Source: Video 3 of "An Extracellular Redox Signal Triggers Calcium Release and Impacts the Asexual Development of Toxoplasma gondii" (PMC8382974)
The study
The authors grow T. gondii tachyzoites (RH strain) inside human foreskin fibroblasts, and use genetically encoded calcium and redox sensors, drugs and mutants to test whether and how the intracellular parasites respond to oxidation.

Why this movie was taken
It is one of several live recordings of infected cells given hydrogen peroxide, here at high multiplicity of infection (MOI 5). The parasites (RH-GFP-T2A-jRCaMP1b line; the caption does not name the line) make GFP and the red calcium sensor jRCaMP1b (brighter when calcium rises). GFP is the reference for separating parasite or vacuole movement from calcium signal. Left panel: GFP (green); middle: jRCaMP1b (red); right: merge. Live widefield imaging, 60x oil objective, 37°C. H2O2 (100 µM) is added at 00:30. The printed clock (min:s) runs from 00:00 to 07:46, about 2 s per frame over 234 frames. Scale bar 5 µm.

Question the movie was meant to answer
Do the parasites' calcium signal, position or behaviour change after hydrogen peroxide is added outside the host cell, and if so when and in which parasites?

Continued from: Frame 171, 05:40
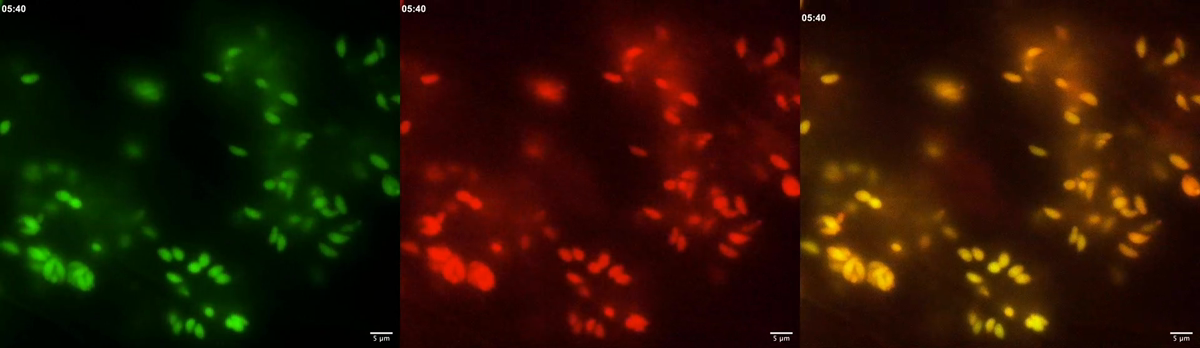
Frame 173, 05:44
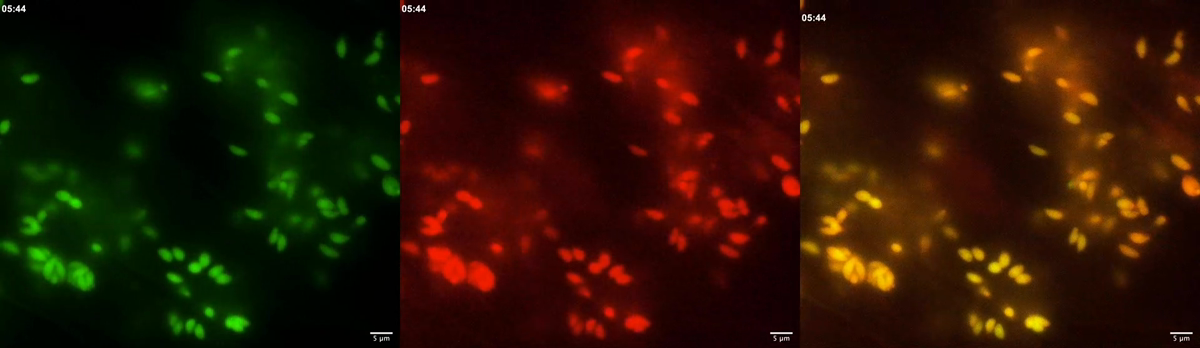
Egress from the small, compact vacuole near the paired neighbours continues. The extension seen at 05:40 becomes a distinct oval body the size and shape of a parasite end, visible in GFP as well as jRCaMP1b, while a notch opens between its sisters. This supports one parasite pushing out ahead as the rosette loosens, and makes a sensor-only artefact unlikely.

Among dispersed parasites near the isolated oval, one thin, elongated cell shrinks to a compact spot by 05:42 and stays so, probably tipping end-on. In other work, tachyzoites twirl upright as well as glide. Nearby, a few others shift closer together. A small, sharper spot also becomes distinct at the edge of the blurred deep vacuole, perhaps a parasite coming out of it.

At 05:42 jRCaMP1b brightens in parasites and sensor-free host alike, then subsides, so it is flicker rather than calcium release. The paired neighbours and isolated oval still hold.

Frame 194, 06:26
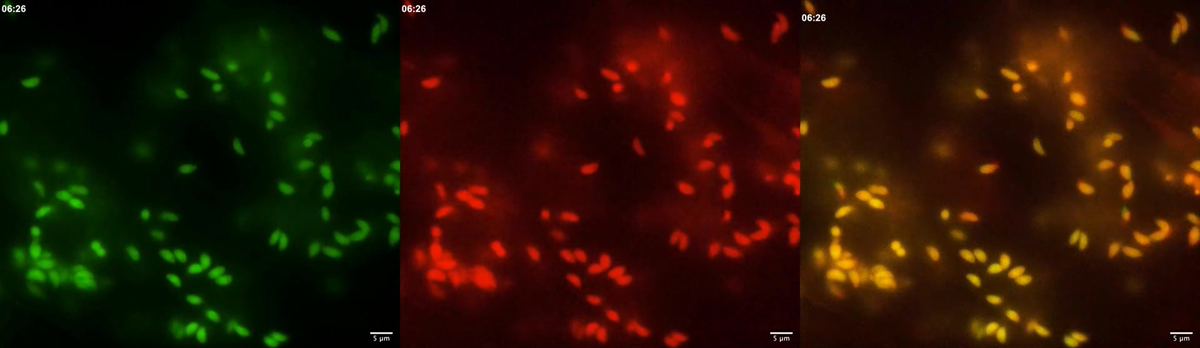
A late calcium step probably precedes the last departures. The small GFP-rich parasite or vacuole at the edge of the view, which had barely responded, brightens steadily in jRCaMP1b from about 05:46 to 05:58 and gains roughly a third on GFP, while the paired neighbours beside it do not brighten. It then shifts inward and rounds up. Because its signal starts well below the display's ceiling, this is one of the clearest rises before movement.

Egress now also opens the paired neighbours, which had held out for over five minutes of peroxide. One of the two loosens from about 05:52 and is separate, curved parasites by 06:12 to 06:26, some strung in an arc with those from the small vacuole. The other stays a compact clump. No spike marks their release, but much of their sensor signal was at the ceiling. Their earlier persistence was delay, not resistance.

The sensor-rich oval deforms by 06:20 and shrinks by 06:26, probably as it starts to release. The blurred deep vacuole fades while a sharp parasite moves about 5 µm from its edge. Free parasites travel individually: one leaving the small vacuole covers roughly 11 µm in about 30 seconds. Such paths fit powered gliding, while much of the lobed cluster barely moves.

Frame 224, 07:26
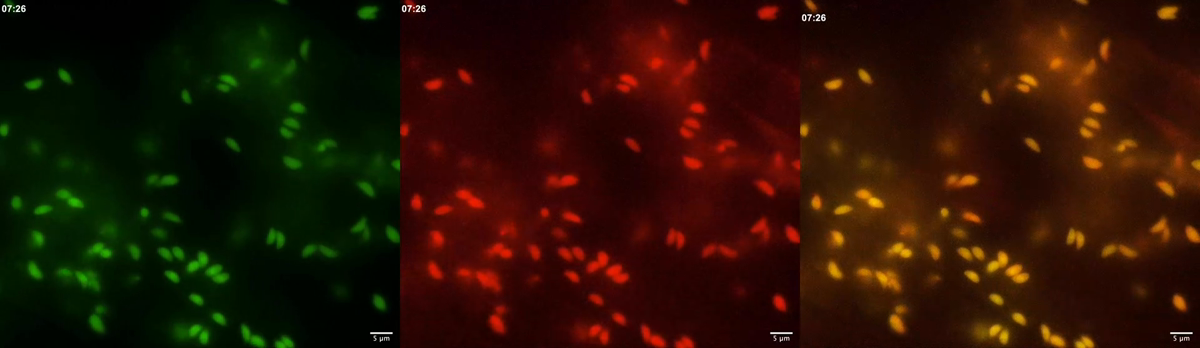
Egress now empties the last compact group among the paired neighbours, so nearly seven minutes after peroxide few tight rosettes remain in focus. Its final clump loosens from about 06:46 and thins to a few slender parasites by 07:26, while the string beside it breaks into singles.

Free parasites alternate between stopping and gliding. In a trio above that clump, one pivots from 06:36 and leaves after 06:56, covering about 7 µm in 20 seconds before blurring out of focus, while its two companions stay put. Elsewhere, another comes into focus in a parasite-free area, moves roughly 9 µm between 06:56 and 07:16, then stops. The lobed cluster's parasites still barely move, so motility is probably switched on and off cell by cell.

Parasites remain bright in jRCaMP1b whether moving or still, with no clear spike. Calcium may stay raised. GFP in stationary parasites fades slowly, by about a tenth over this minute, with no sudden loss, which fits bleaching and argues against widespread lysis; it also means a rising sensor-to-GFP balance here need not be calcium. Host exit and re-invasion cannot be judged without a host membrane marker.

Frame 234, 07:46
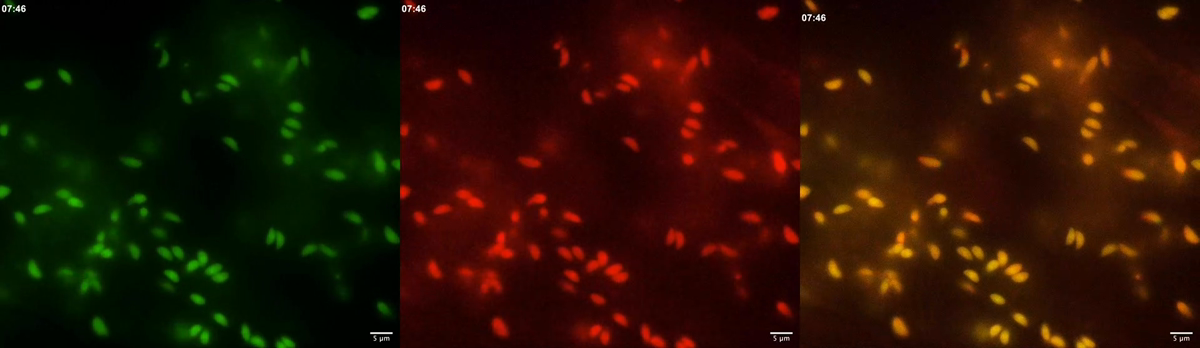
Freed parasites are still gliding, stopping and turning when recording ends, over seven minutes after peroxide. A touching pair shows it best: both cells swing round by 07:32, then one glides about 4 µm to rest beside a compact neighbour by 07:36, while the other glides away and by 07:46 has turned and covered roughly 10 µm. Another parasite travels roughly 6 µm in 20 seconds, while most cells around them hardly move. Such independent paths fit self-powered motility, not flow.

A small, sensor-rich parasite comes into focus at 07:36, then stretches into a curved, moving cell by 07:44 to 07:46, probably tipping from end-on into the focal plane. A tinier sensor-rich spot nearby stays put with a high jRCaMP1b-to-GFP balance, so movement between exposures explains it less well. Higher calcium is possible, but focus, pH or expression could also explain it.

Overall, a gradual sensor rise, then steeper steps in several vacuoles, preceded staggered vacuole breakdown from about four minutes after peroxide. This fits oxidation engaging calcium-driven egress, but causation needs untreated and calcium-blocked controls. Most parasites keep their GFP, arguing against mass lysis.

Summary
Toxoplasma tachyzoites replicate as joined rosettes inside vacuoles. In other work, raised cytosolic calcium switches on kinases that drive secretion, gliding and egress. Before peroxide (00:00 to 00:30) the rosettes were intact and jRCaMP1b was dim, although two small parasites or vacuoles had brightened by 00:18. After addition at 00:30, jRCaMP1b rose against nearly level GFP, most clearly from 00:34 to 00:52. It kept climbing slowly in most vacuoles, including the lobed cluster, and was levelling off by 03:36 with the rosettes still closed. Calcium was probably raised for minutes without visible motility.

A steeper sensor step then came in several vacuoles: the deeper one near the lobed cluster (04:14 to 04:22) and the lobes of the cluster (04:24 to 04:32). Egress followed within seconds there, in the central rosettes (first movement 04:22 to 04:30, dispersal by 04:52), then in the two-lobed vacuole (from 04:58), a small compact vacuole (05:38) and the paired neighbours (05:52 to 07:26). A weakly responding parasite or vacuole at the edge brightened from 05:46 to 05:58, then moved. Freed parasites glided, pivoted and stopped individually until 07:46.

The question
Yes: sensor signal, position and behaviour all change after peroxide, but the movie answers only partly. The slow sensor rise between 00:00 and 02:00 occurs in most vacuoles. Frames to 03:40 show intact rosettes; 04:40, 04:52 and 05:40 show them dispersing, and by 07:46 few remain in focus. Movement is therefore secure, and staggered between vacuoles.

The calcium reading is less secure. Some brightening preceded peroxide. Single-frame flicker in the sensor channel (00:54, 01:58, 02:50, 04:10) is shared by sensor-free host and is not calcium. The central, two-lobed and paired vacuoles reach the display's ceiling, so spikes there would be clipped. GFP fades late, which raises the ratio. Two companion recordings of single vacuoles help: in one, peroxide gave only a slow rise and no egress for over five minutes until ionophore was added; in the other, a steep rise preceded egress. Without untreated or calcium-blocked controls, peroxide is the likely cause but not a proven one. Exit from host cells cannot be confirmed.

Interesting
First, the rise has two phases: minutes of slow climb with closed rosettes, then, where the signal is not clipped, a step seconds before movement. The slow phase alone seems insufficient. In other work calcium and cyclic nucleotide signals reinforce each other during egress (PMC9624417), and such feedback could produce the step. I am confident of the lag, and moderately of the step. Quantify unclipped ratios per vacuole, with a cGMP-dependent kinase inhibitor and a peroxide dose series.

Second, sisters disperse within seconds to tens of seconds of one another, whereas vacuoles differ by over two minutes, and even adjacent lobes of one cluster step at different times. Sisters exchange cytoplasm within a vacuole but not between vacuoles (PMC5477499), which could synchronise them. I am moderately sure of the pattern. Mutants lacking this connection, plus a host-cell marker, would separate vacuole from host effects.

Third, freed parasites mostly stay bright, yet some glide at about half a micrometre per second while lobed-cluster neighbours barely move. Raised calcium may be insufficient for sustained gliding, or oxidation or an intact host membrane may restrain it. I am sure of the mixed behaviour, not its cause. Track single cells with a host membrane marker, then wash out the peroxide.

